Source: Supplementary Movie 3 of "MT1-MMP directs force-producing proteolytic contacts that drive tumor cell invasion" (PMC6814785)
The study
The authors plate human MDA-MB-231 breast cancer cells on fibrillar type I collagen and film invadopodia, the actin-based, matrix-degrading contacts that invasive cells form with the matrix. They test what matrix-degrading enzymes (matrix metalloproteinases, MMPs), actin and myosin each do in them, using drugs, gene knockdown and laser cutting.

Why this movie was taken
It is the MMP-inhibitor condition, to be compared with films of cells without the drug. The cells were treated with GM6001 (40 µM), an MMP inhibitor that is present from the first frame, and plated on a thin collagen layer (about 5-10 µm). Green is Tks5-GFP, a scaffold protein that marks invadopodia; magenta is fluorescently labelled collagen. There is a single merged panel, taken by spinning-disk confocal microscopy, one image per minute for 1 h (clock in h:min). The asterisk marks a neighbouring cell with low Tks5-GFP expression. Scale bar 10 µm.

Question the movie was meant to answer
When MMP activity is inhibited, how do the Tks5-positive structures and the collagen fibres under the cell behave over an hour?

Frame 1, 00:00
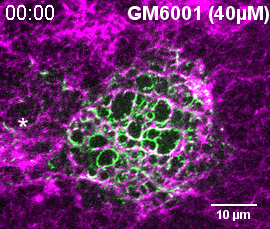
This MDA-MB-231 cell is gripping the collagen beneath it through an extensive set of invadopodia, which Tks5-GFP marks as curved segments and closed rings lining fibre-bounded openings about 1-7 µm across. Tks5 is a scaffold that binds membrane phosphoinositides and is known to bring in the machinery for N-WASP- and Arp2/3-driven actin assembly [PMC7480108]. Invadopodia also concentrate the membrane-anchored protease MT1-MMP. On fibrillar collagen they normally assemble along the fibres; MMPs cut the fibres while growing actin can push them aside, so rings can widen and open the matrix. GM6001 blocks the catalytic step, so the movie tests what the remaining actin and myosin forces can do against uncleaved fibres.

Tks5 structures are already abundant, so blocking MMPs has not abolished them. Many lie directly against collagen or overlap it, often on the inner side of a fibre loop. Collagen away from the cell is a finer mesh without such large openings, so the cell has probably rearranged its substrate, drawing or pushing fibres into bundles, including the dense patch at one margin. Some openings could be original pores or could predate the drug; one frame cannot say. The low-expressing neighbour shows only scattered Tks5. Whether the rings expand, stall or shrink is the question now.

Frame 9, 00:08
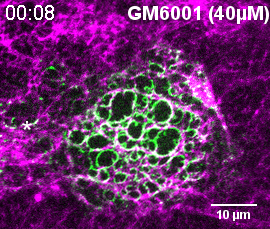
The invadopodia keep their hold on the collagen but barely enlarge: over eight minutes the big Tks5 rings stay in place, each recognisable, with nearly unchanged diameters. A few become rounder, notably the large one right of the cell's centre, and several small segments toward the lower edge now read as closed rings around pores. Tks5 scaffolds are therefore still being remodelled, probably with continuing actin assembly, while uncleaved fibres resist wide opening. Slight focus drift could sharpen some of these outlines, so I would not call each one new.

The clearer change is at the right margin, where the cell appears to push its collagen outward. The edge of the dense patch advances by roughly 1.5-2 µm, and from about 00:03 a straight, collagen-rich border extends down from it, with faint Tks5 signal filling the thin margin behind. Outward movement fits spreading or protrusion that presses or drags fibres along; the straightness also suggests tension, so pulling between adhesions may contribute. Either way, the matrix is rearranged by force with MMPs inhibited. The neighbour forms only short Tks5 arcs, some along curved fibres.

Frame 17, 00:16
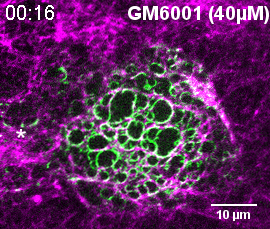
The largest established invadopodia remain in a near-stalemate with the uncleaved collagen: after another eight minutes their Tks5 rings hold position and change little in diameter. The biggest, left of the cell's centre, has only smoothed its scalloped outline. This is what I would expect if actin still pushes outward but intact, bundled fibres carry the load, though the movie shows neither actin nor force.

Finer collagen gives way more easily. Above and to the right of the biggest ring, a faint collagen septum between two adjoining pores loses definition from about 00:10, and a small Tks5 ring forms within it by 00:16. At the upper left edge a pore starts to clear in hazy collagen. Fibres could be pushed aside, lifted out of the focal plane or cut by residual protease. An isolated Tks5 patch above the neighbour lengthens from about 00:12 into an arc down one side of a pore, so assembly along curved matrix edges persists with MMPs inhibited; which cell owns it is unclear.

At the right margin, the collagen strand becomes denser and longer while its upper part edges another 0.5-1 µm outward, consistent with continued spreading. The neighbour still builds only short, scattered Tks5 segments.

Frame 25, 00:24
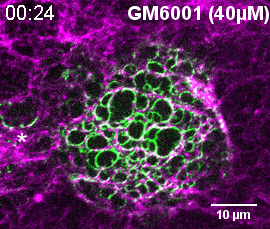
The largest invadopodia at the cell's core still hold against uncleaved collagen, the biggest ring's main lobe staying near 5.8 µm across its short axis, but new openings form between and beside them. Above and to the right of that ring, where the collagen septum was fading, a new Tks5-lined compartment opens from about 00:18 between the two older pores and spreads both ways; the septum is almost gone by 00:24. At the upper left edge, the clearing pore becomes a distinct opening about 3.5 µm wide with Tks5 patches on its border. Thin or poorly anchored fibres probably yield first, though a focus change could exaggerate both.

Scaffold also turns over within stable rings. Inside the round ring right of centre, a Tks5 arc crosses the lower part, probably a small neighbouring ring bulging in. The isolated arc above the neighbour kinks by 00:19 and collapses to a faint clump by 00:24, so assembly with MMPs inhibited does not guarantee stability. By contrast, the neighbour itself extends its segments into a nearly continuous cup around the lower side of one pore.

Near the right margin, the collagen strand's lower part shifts inward by roughly 1 µm, reversing its outward drift; contractile pulling could explain it.

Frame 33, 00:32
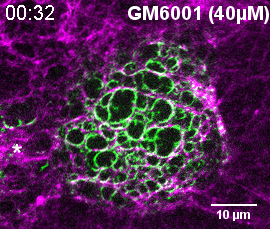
The large core invadopodia remain stalled against uncleaved collagen: the biggest Tks5 ring keeps nearly the same outline, its main lobe about 5.9 µm across. Scaffold around it still turns over. In the broad space above and to the right of it, the small Tks5 ring at the base is lost by about 00:28 and the new middle compartment widens, leaving one broad loop that keeps a partition on its left and a thin inner arc on its right. Compartments are therefore being absorbed gradually, without clear displacement of the surrounding collagen bundles. At the upper left edge, the new pore gains a more complete Tks5 rim and widens to a little over 4 µm, so Tks5 assembly accompanies its opening.

The arc crossing the round ring right of centre largely disappears, so it was transient rather than a lasting partition. The faint clump above the neighbour also vanishes by about 00:30, completing that structure's loss, and the neighbour's cup breaks back into segments.

At the right margin, the collagen strand moves roughly another 1 µm inward and looks thinner and more beaded. The weakly labelled area beside it narrows. Cell contraction or partial retraction could explain both, so force alone moves peripheral collagen without producing sustained pore expansion there.

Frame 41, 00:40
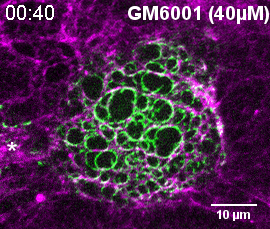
The core invadopodia stay anchored in the uncleaved collagen, but one of them is gaining room slowly. The large ring below and right of the cell's centre becomes smoother and rounder and reaches about 6.1 by 6.5 µm, up from about 4.8 by 5.5 µm at the start. Its collagen-backed walls have moved apart by fractions of a micrometre at a time, which fits a weak sustained push, probably from actin, against fibres that creep. The biggest ring's main lobe, by contrast, has grown only slightly, to about 6.1 µm across. The broad loop above it rounds up while keeping an inner arc, and small Tks5 arcs form again inside the round ring right of centre.

The peripheral matrix yields a little more. The pore at the upper left edge widens modestly, to nearly 5 µm across and somewhat more along its long axis, and the opening at the cell's top gains a clearer Tks5 rim. Slow expansion is therefore possible with MMPs inhibited, probably where fibres are less constrained, though slight focus drift could contribute.

At the right margin, the collagen strand's middle shifts inward by under 0.5 µm, but its lower end swings in by nearly 2 µm and becomes more continuous, consistent with sustained pulling. In the neighbour, the Tks5 segments shorten and its separate streak shrinks to a spot, so those assemblies remain short-lived.

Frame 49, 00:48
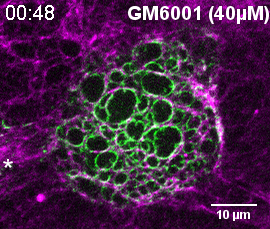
The core invadopodia are simplifying their Tks5 scaffold while one of them begins to widen. In the round ring right of centre, the internal arcs, which had re-formed since the one I called transient, thin out and are gone by 00:48. The broad loop above the largest ring also absorbs its inner arc, which flattens onto the lower wall by about 00:46. Both end as cleaner single rings, so loss of partitions is one way they make space. Within the largest ring, the main lobe gains about 0.8 µm, to nearly 7 µm across, mostly because the wall on the side facing the round ring moves outward at the expense of a small compartment there; the internal partition on the other side shifts only 0.1-0.2 µm and the outer left rim holds.

The upper left pore continues widening, to about 5.5 µm, supporting slow, local yielding of uncleaved fibres, probably pushed or pulled apart. Beyond the cell, another collagen opening clears without a clear Tks5 rim, so traction from nearby cells could contribute.

The right collagen strand bows inward at its lower end, consistent with contraction. The neighbour's Tks5 segments mostly disappear while collagen between the cells looks more aligned, possibly under tension.

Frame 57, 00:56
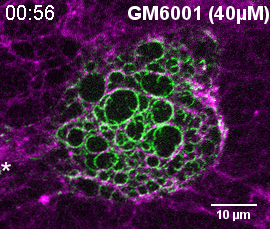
The core invadopodia keep remodelling, and the largest one edges wider still. Its main lobe rounds up and gains about 0.8 µm, now mostly as its internal partition moves closer to an outer left rim that holds. The large ring below and right of centre also creeps outward, by a few tenths of a micrometre. Scaffold cycling continues: faint arcs reappear inside the round ring right of centre, and a Tks5 hook grows inward from the roof of the broad loop above it from about 00:53. The cleaner rings I described earlier were therefore not a final state.

The upper left pore reaches about 6 µm, so uncleaved fibres keep yielding slowly there. The lower cell margin draws in by up to 1 µm, and a collagen clump beyond it jumps a similar distance toward the cell between 00:53 and 00:55, probably from contractile pull or slipping fibres. The right strand's middle instead bulges outward by about 1 µm. Beyond the cell, one collagen opening loses contrast by 00:56 while its neighbours stay dark, so the change is local: fibres may be relaxing back over that pore or tilting into the plane, rather than the whole field losing focus. The neighbour makes only brief segments.

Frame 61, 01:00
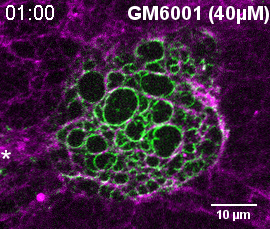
The cell ends the hour still gripping a largely intact collagen lattice, and its invadopodia have gained limited space in two ways. In the largest ring, the internal partition meets the outer left rim along its upper stretch, leaving a smooth oval about 8 by 8.5 µm and a small compartment at its lower left; this gain looks like neighbouring compartments being absorbed, probably through actin assembly and membrane tension. The large ring below and right of centre ends at about 6.3 by 7 µm with collagen-backed walls modestly farther apart, so fibres have also yielded a little. The hook in the broad loop disappears, so it was transient too. The upper left pore changes little beyond its earlier widening.

The collagen clump beyond the lower margin moves back outward by nearly 1 µm, while the nearby Tks5- and collagen-lined edge extends 1-2 µm the same way. The earlier pull was thus reversible, probably elastic recoil as contraction or grip eased, though renewed protrusion could contribute. The neighbour assembles a Tks5 segment at 00:59 that is nearly gone a minute later. Overall, MMP inhibition spares Tks5 assembly and turnover but goes with slow, limited opening: in the study's untreated film, one ring widens from about 4 to 11.5 µm within the hour.

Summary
This MDA-MB-231 cell holds uncleaved collagen through invadopodia that Tks5 scaffolds into arcs and rings along fibre-lined pores. Actin probably pushes on these rims, and myosin may pull on the wider matrix; neither was imaged. Tks5 rings were abundant at 00:00, and most core rings stayed recognisable throughout.

Opening was slow and uneven. The largest ring's main lobe grew from about 5.5 by 7 µm to 8 by 8.5 µm, mostly after 00:40, as its partitions shifted outward on both sides. The large ring below and right of centre crept from about 4.8 by 5.5 to 6.3 by 7 µm, its fibre-backed walls moving apart. Above and right of the largest ring, a collagen septum faded, a new compartment opened there from about 00:18, and by 00:46 it had absorbed its inner arc into one broad loop. A pore at the upper left edge cleared from hazy collagen after about 00:12, gained a Tks5 rim and reached 6 µm or more. The lower left ring hardly changed, and short arcs came and went within minutes. Collagen at the right margin moved outward first, then inward, then its middle bulged out again.

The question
With GM6001 present from the start, Tks5 structures persisted and turned over. Collagen remained around and beneath the cell, bundled and shifted by micrometres rather than broadly cleared. Compare 00:00, 00:32 and 01:00 for the largest and lower right rings, and the nearly constant ring at the lower left. Force with MMPs inhibited can therefore rearrange matrix and open some pores. The collagen signal fell by about 45% both under the cell and outside it, which points to bleaching, not selective clearing.

The movie answers partly, and the study's untreated film supplies the contrast: there, one ring widened from about 4 to 11.5 µm and another opening from about 6 µm at 00:08 to roughly 12 by 17 µm. Inhibition thus goes with much less expansion, although that is one cell per condition on differently textured collagen. There is no drug-efficacy check or cleavage readout, so residual protease activity remains possible.

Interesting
First, rings share walls and round up as partitions shift or disappear (00:16-01:00), like compartments in a foam. Membrane tension may shape them alongside fibre mechanics. The geometry is clear; the mechanism is a guess. Membrane and actin markers, with laser cuts of single partitions, would test it.

Second, rings in one cell behave differently: the upper left pore opens and the lower right ring nearly doubles its inner area, while the lower left ring scarcely changes. Local fibre stiffness, actin assembly or residual protease activity could explain this. I am confident of the difference, not its cause. Tracking ring area against collagen density, actin and a cleaved-collagen antibody would separate these.

Third, collagen at the margins moves reversibly: the lower clump goes in by 00:55 and back by 01:00, and the right strand moves out, in, then partly out. This suggests elastic loading and release, moderately likely, though slipping grip or protrusion could contribute. The study's captions report that ROCK or myosin II inhibition leaves invadopodia dynamics unperturbed, so marginal pulling and ring expansion may use different motors. Myosin inhibition with bead-based traction measurements would test it.

